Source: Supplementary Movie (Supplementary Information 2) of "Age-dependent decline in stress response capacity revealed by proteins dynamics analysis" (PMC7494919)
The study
The authors trap budding yeast (Saccharomyces cerevisiae) mother cells under pillars in a microfluidic chip, give them pulses of osmotic stress, and follow fluorescent proteins in single cells during replicative ageing.

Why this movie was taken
It illustrates single-cell tracking with two reporters. The strain carries TPS2-GFP (green), an osmotic-stress-related protein measured as whole-cell mean intensity, and MCM-mCherry (red), a cell-cycle marker that is nuclear in G1 and exported in S and M phases. Top, left to right: phase contrast, GFP, mCherry; the yellow outline marks the tracked cell. Below, a graph is drawn over time: TPS2-GFP (green, left axis) and nuclear MCM index (orange, right axis), with numbers at MCM peaks. Grey bars mark 1 h pulses of 0.4 M KCl, given every 6 h with normal medium between. Images are 15 min apart; the printed clock (h:min) runs from 06:30 to 49:30. Scale bar 5 µm.

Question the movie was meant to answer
How do the TPS2-GFP level and the cell-cycle marker behave in one cell over time under repeated osmotic pulses?

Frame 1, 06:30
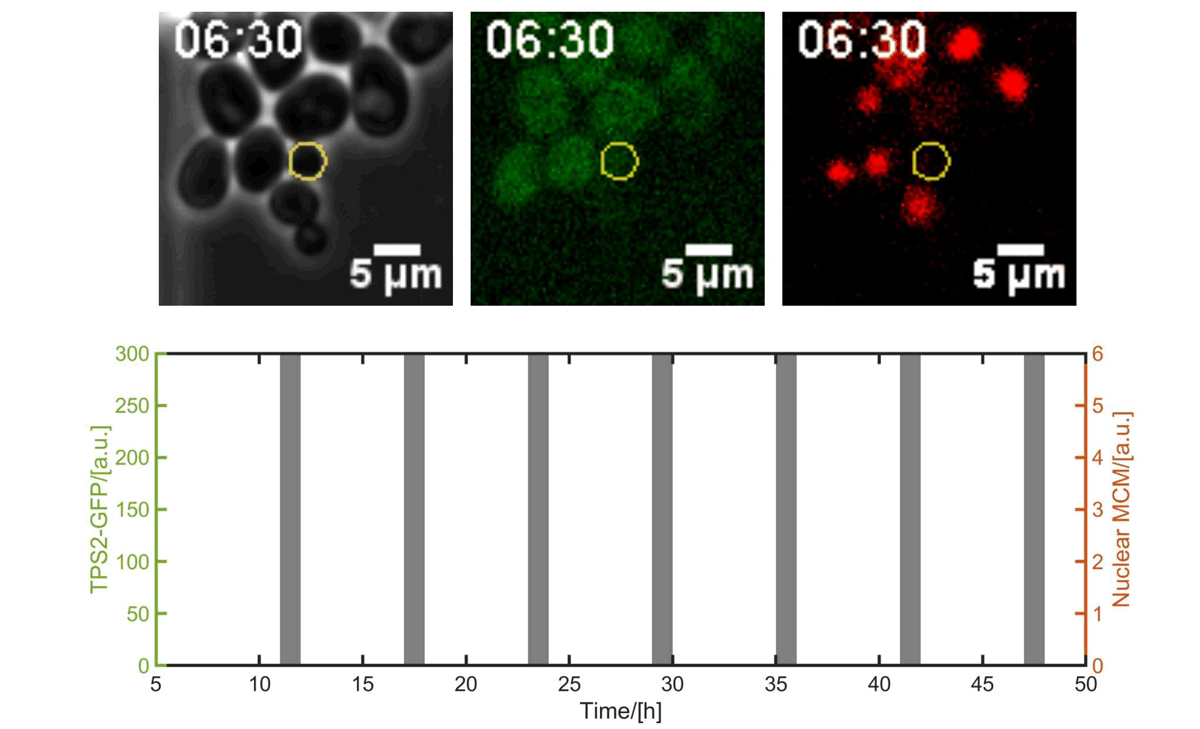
The tracked cell is a very small yeast cell at the start of its life, growing in normal medium about 4.5 h before its first osmotic pulse. It is much smaller than its neighbours and shows no clear MCM-mCherry spot, so it is probably a bud or a newborn daughter that has not yet built up a nuclear MCM pool; a still image cannot show whether it has separated, or from which mother.

MCM is the replicative helicase. It enters the nucleus as cells leave mitosis, is loaded onto origins in G1, and is exported under CDK control once S phase begins, so each nuclear peak should mark one division cycle. The neighbours are unsynchronised: several hold MCM in compact nuclei, as in G1, while one large cell has only a diffuse signal.

TPS2 is the phosphatase that completes synthesis of trehalose, a stress protectant. Its GFP fusion is dim and spread through the neighbours' cytoplasm, a basal unstressed level, and near background in the tracked cell.

KCl at 0.4 M will draw water out of the cells. In other work this activates Hog1, which drives glycerol accumulation, and stress genes. The repeated pulses test whether TPS2 responds similarly each time and whether division pauses as the cell ages.

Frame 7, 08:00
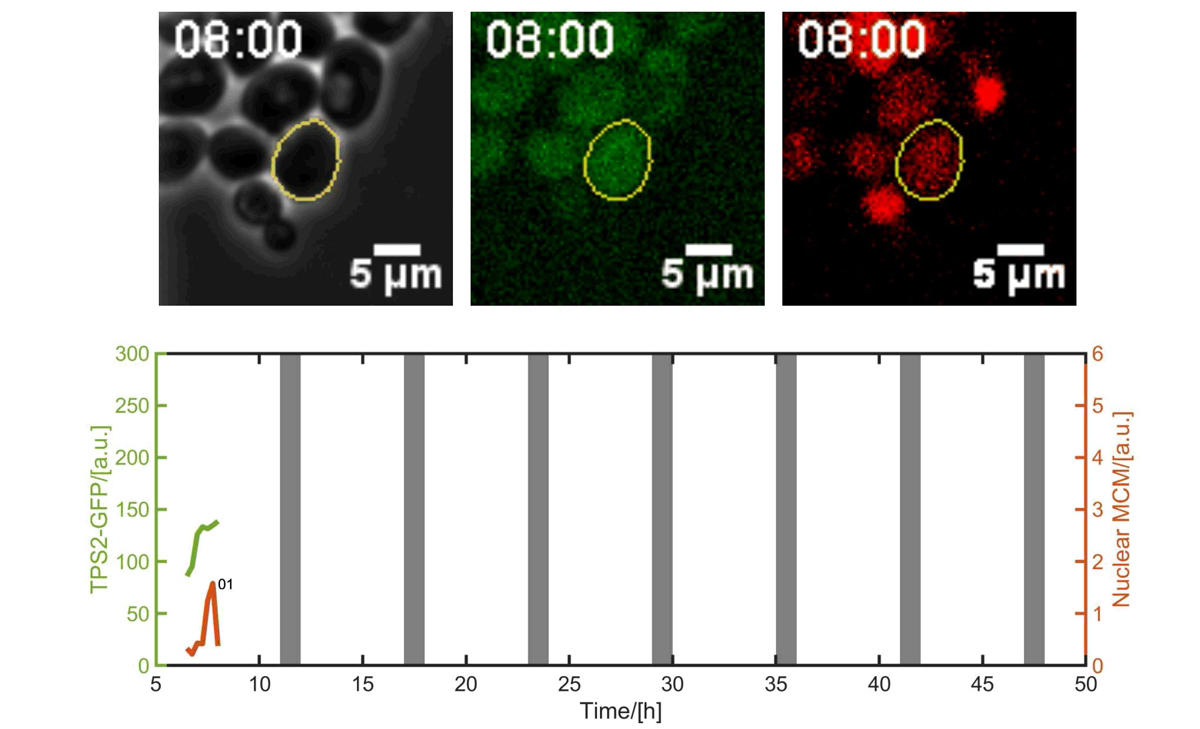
The tracked cell has grown from a bud into a daughter, passed through its first G1 and, by 08:00, probably entered S phase. That settles the earlier uncertainty: at 06:30 it was almost certainly a bud. It then roughly doubled in diameter while its MCM signal rose but stayed diffuse, as expected when cytoplasm is shared with a mother in S or M phase.

MCM concentrated into a compact nucleus at 07:30, in the same frame as in the large, previously diffuse cell just above. This cell is therefore probably the mother, both nuclei importing MCM as falling CDK activity ends mitosis. The mother's MCM is diffuse again by 07:45; the daughter's nuclear index peaks then (peak 01, about 1.6) and falls to 0.4 at 08:00. A longer daughter G1 fits the known size control in budding yeast.

TPS2-GFP rises from about 90 to 135, mostly by 07:15, reaching its neighbours' level. With no KCl yet, this is probably bud filling plus a thicker light path, not stress induction.

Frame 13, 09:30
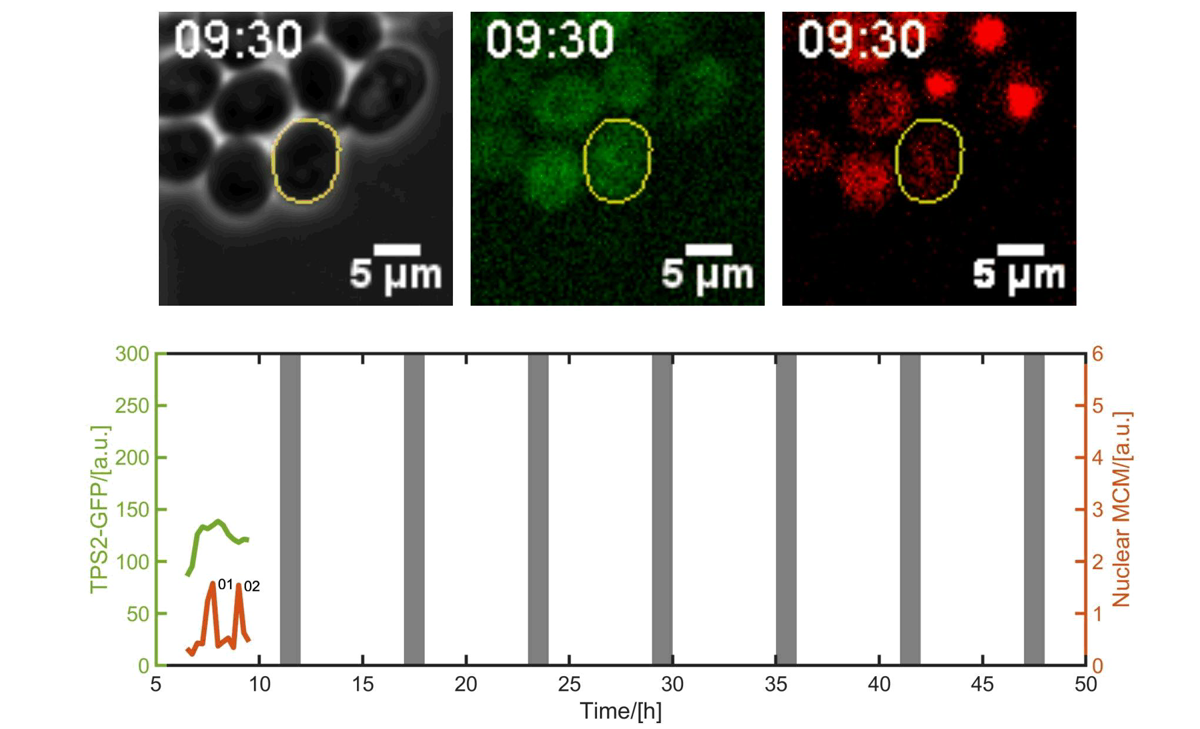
The tracked cell has completed its first cycle as a mother and has probably entered S phase again. MCM stays diffuse through S and M phases until 08:45, concentrates in a compact nucleus at 09:00 (peak 02, about 1.5), then is largely exported by 09:15. The peaks are 75 min apart, supporting the earlier reading that S phase began near 08:00. This nuclear phase fills one frame, against two after birth, as expected if a cell already at division size needs little G1 growth.

Its daughter is probably the small cell that grew just above it: that cell shows compact MCM from 09:00, in step with the tracked cell, and keeps it through 09:30. The tracked cell's dimmer diffuse MCM afterwards could reflect equal sharing of the nuclear pool with a smaller daughter.

TPS2-GFP slips from about 138 to 120 and levels off. With no KCl yet, this is probably basal variation or dilution by growth, giving an unstressed baseline.

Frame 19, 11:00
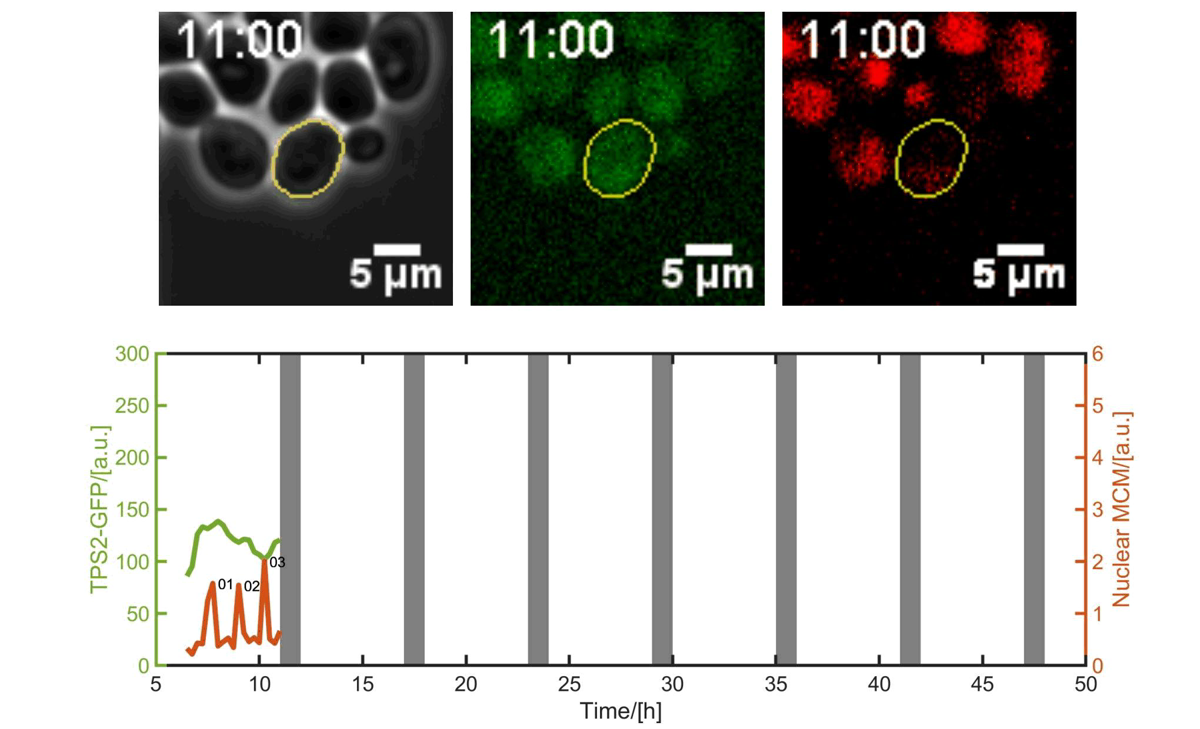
The tracked cell has finished its second cycle as a mother, is probably in S phase with a new bud, and is losing water as the first KCl pulse arrives at 11:00. Her outlined area falls about 12% within one frame, to about 8 µm across, and the gaps of medium between neighbours widen, so the cells shrink together. In other work 0.4 M NaCl immediately removes about 30% of cell volume (PMC3835318).

MCM stays diffuse until 10:15, concentrates in a compact nucleus at one edge of the cell (peak 03, about 2.0), and is exported by 10:30. All three peaks are 75 min apart, so the unstressed cycle is regular to within the 15 min sampling, with a brief mother G1. A small bud is visible beside the cell at 10:45 and larger at 11:00, as expected when G1 CDK activity triggers budding and MCM export together. The previous daughter is probably among the small cells just above, which hold compact MCM, but its identity is unclear.

TPS2-GFP falls from about 120 to 105 near 10:15, then recovers to about 114 by 10:45, before the KCl, which probably reflects cell-cycle or cell-shape variation. The last step to about 120 coincides with the shrinkage and could be simple concentration of existing protein.

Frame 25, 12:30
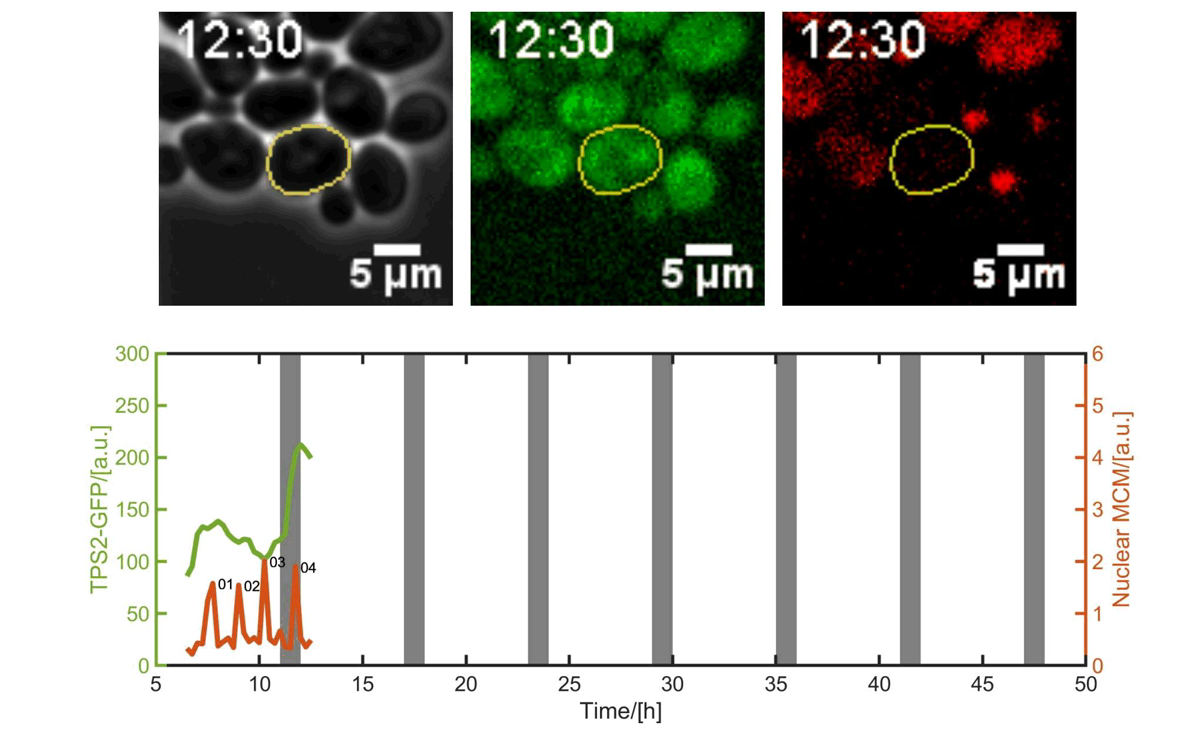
The tracked cell mounts its first osmotic response while still dividing. She regains her pre-stress size by about 11:45, still in KCl, as expected once glycerol has accumulated; in other work cells in 0.4 M NaCl almost recover within 45 min (PMC3835318). TPS2-GFP barely moves in the first 15 min of KCl, then climbs from about 125 at 11:15 to 212 at 12:00, and the neighbours brighten together. TPS2 therefore rises while her volume is recovering, so water loss cannot explain the 70% gain. The lag and the shared rise fit stress-induced synthesis, probably through Hog1 and the general stress factors Msn2/4. After KCl is removed, the level slips only to about 200 by 12:30, suggesting that induction is ending.

MCM returns to the mother's nucleus at 11:45 (peak 04, about 1.9) and is exported by 12:00. This cycle lasts 90 min against 75, one sampling step longer, so any delay is brief. The daughter concentrates MCM at the same time but keeps it through 12:30, again showing a longer G1. The small bud now between them is therefore probably the mother's.

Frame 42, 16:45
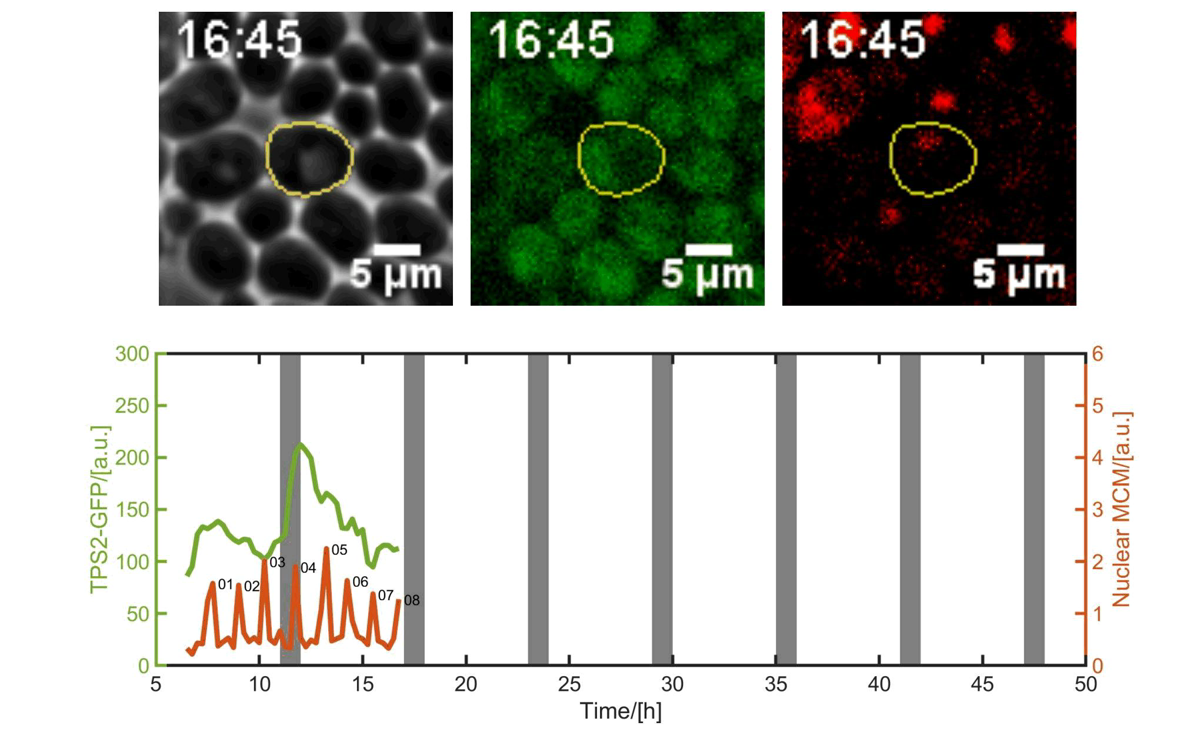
The tracked cell clears its stress-induced TPS2 and returns to regular division, reaching a new G1 just before the second pulse. TPS2-GFP falls in two steps, from about 200 to 160 by 13:00 and, after a pause, to 95 by 15:30, then settles near 112, within its pre-stress range; neighbours dim too. The excess over baseline halves within about an hour of KCl removal. The likely explanation is that induction has stopped and growth into buds dilutes the protein, but buds smaller than the mother probably cannot halve it so fast, so degradation or swelling may add to this. By 16:45 the cell contains a large pale body, probably its vacuole, where TPS2-GFP is weaker. A larger vacuole would lower the whole-cell mean without any protein loss.

MCM is already faintly compact in the nucleus at 13:00 and peaks at 13:15 (peak 05), then returns at 14:15, 15:30 and 16:45 (peaks 06–08). Counted to that first appearance, the cycle after the pulse takes 75 min, and the later entries are also 75 min apart, so the salt leaves no lasting slowdown. The peaks weaken from about 2.2 to 1.25, perhaps because MCM is shared with daughters or the nucleus lies out of focus.

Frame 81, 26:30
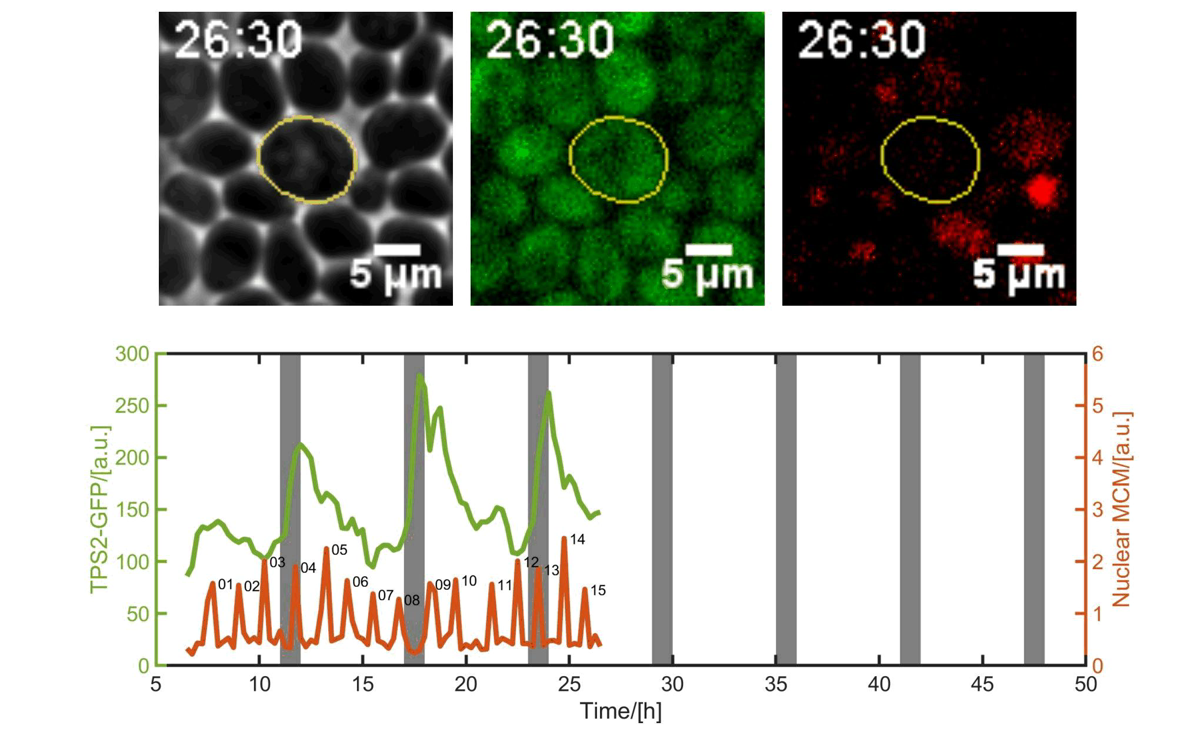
The ageing mother responds strongly to the second and third KCl pulses and keeps dividing. At 17:00 and 23:00 the gaps between cells widen at once; her own outlined area falls only about 3% and then 10%, and is regained within about 30 min. TPS2-GFP climbs from about 110–120 to 280 near 17:45 and to 262 at 24:00, both above the first pulse's 212, so the response has not weakened; from one cell, an increase with age or with earlier stress is only a guess. Neighbours brighten too. TPS2 sits in the cytoplasm around a dimmer area, probably the vacuole.

The level dips at 18:15, just after KCl removal, and partly rebounds. Neighbours dip in the same frame as the gaps between cells close, so swelling on return to normal medium is a likely cause, though a shared imaging dip is possible. After the third pulse, the excess more than halves within 45 min, again faster than dilution by small buds predicts; swelling, degradation or a larger vacuole probably adds to it.

Peaks 09–15 show seven more nuclear MCM entries. The interval spanning pulse two is 90 min, but pulse three brings no delay (60, then 75 min), and the longest, 105 min, falls in normal medium. The mother's outlined area is also nearly 30% larger by 26:30, as is known for ageing yeast.

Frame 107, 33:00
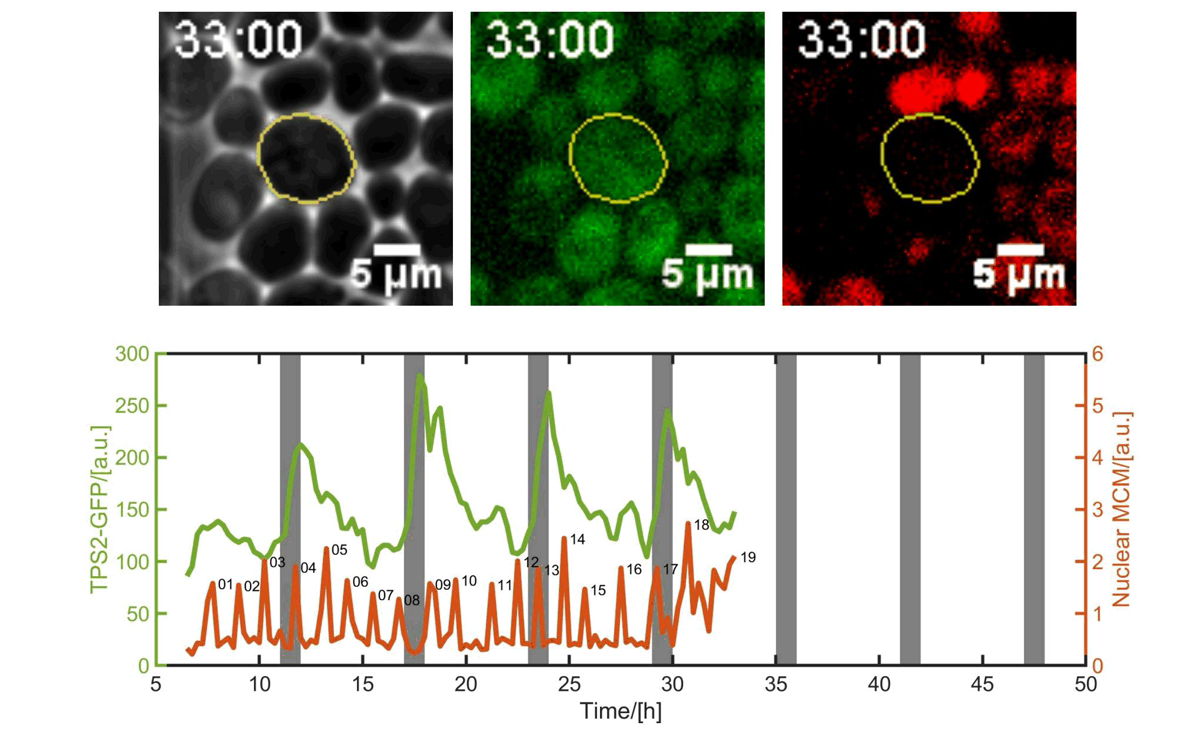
The mother makes a fourth strong TPS2 response and keeps cycling, though more slowly and with little visible MCM. In normal medium TPS2-GFP wavers between about 155 and 105. When KCl arrives at 29:00 she shrinks by about 13% in area, then TPS2 climbs to about 245 by 29:45, as neighbours brighten too, and falls to about 130–145 by 33:00. Peaks of 280, 262 and 245 hint at a weakening response, but this is small beside the baseline swings. The induction pathway evidently still works.

Her nucleus holds compact MCM at 27:30 (peak 16), 105 min after the previous entry, so that long cycle precedes the pulse. MCM re-enters at 29:00, just as KCl arrives, and is still nuclear at 29:15 (peak 17), two frames instead of her usual one. This could be a short salt-induced G1 delay; in other work Hog1 raises the CDK inhibitors Sic1 and Cip1 and holds cells before S phase (PMC7209309).

The index then stays high and jagged because bright neighbouring nuclei lie against her edge, but her own nucleus still shows: a faint patch at 31:00 and a clear compact spot well inside her at 32:45, diffuse again at 33:00. Peak 19 is therefore real, while peak 18, at 30:45, has no nucleus inside her in that frame. Intervals of about 120 and 105 min suggest slowing, not a pause.

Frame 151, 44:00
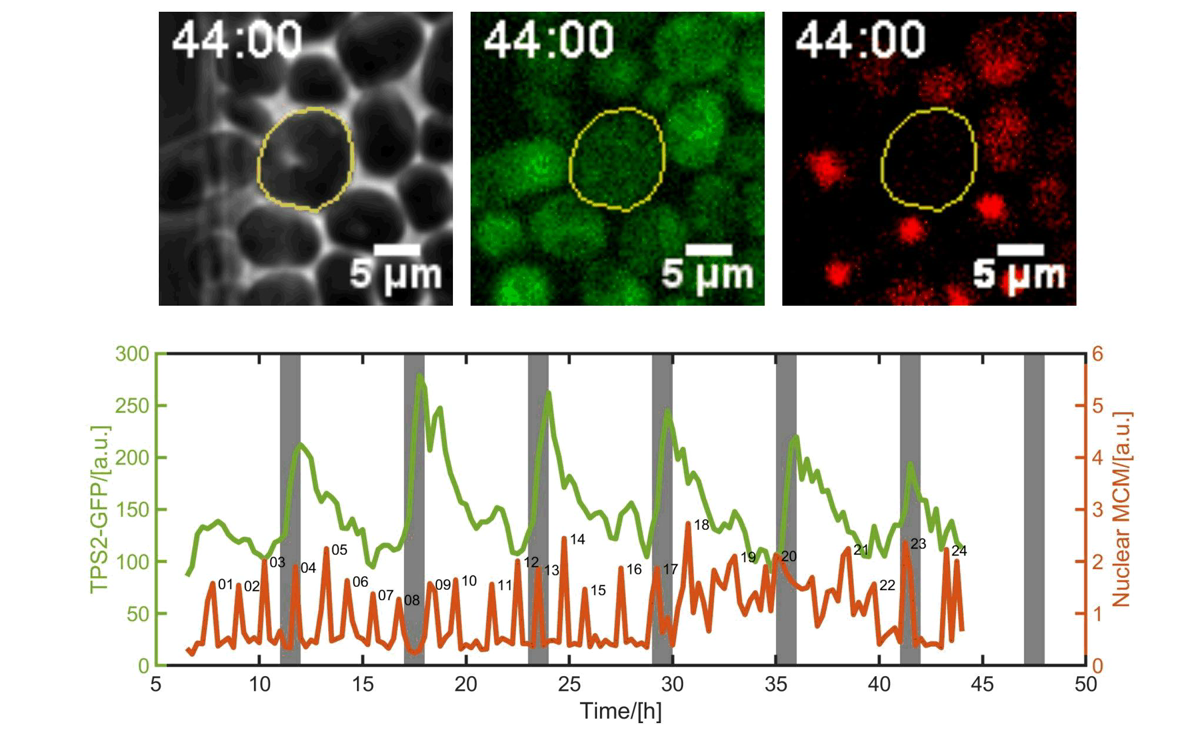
The old mother still senses salt and still cycles, but her TPS2 response is weakening. She shrinks by about 11% in area at 35:00 and 8% at 41:00, and the fifth and sixth pulses raise TPS2-GFP to about 220 and 193, extending the decline from 280, 262 and 245. The sixth gain is especially small because she starts near 135, and she ends dimmer than several neighbours. Declining synthesis is likely, but her increasingly pale interior, probably an enlarged vacuole, would also lower the whole-cell mean.

Compact MCM appears well inside her at 34:00, 35:00–35:30, 36:45 and 38:00, the last two faint, so she divides about every 60–105 min. The entry that coincides with the fifth pulse lasts three frames instead of one, again fitting a brief G1 delay. The index between these entries is raised by neighbours' nuclei at her edge and drops to about 0.6 once they move away near 40:00. The labelled peaks therefore skip 34:00 and 36:45, and peak 22 has no nucleus behind it.

No entry is visible from 38:00 until 41:15, so one cycle was very long or an entry fell between frames. Diffuse MCM rises at 40:45–41:00, then fills a bright, elongated nucleus at 41:15–41:30 (peak 23), far brighter than in recent cycles, and a compact one at 43:15 (peak 24). Other work describes a burst of nuclear histone signal after ageing mothers begin to slow, alongside rDNA circles (PMC9444243); such circles carry origins and might also hold more MCM, but that is a guess. The spike at 43:45 has no nucleus inside her, and MCM is faint at 44:00.

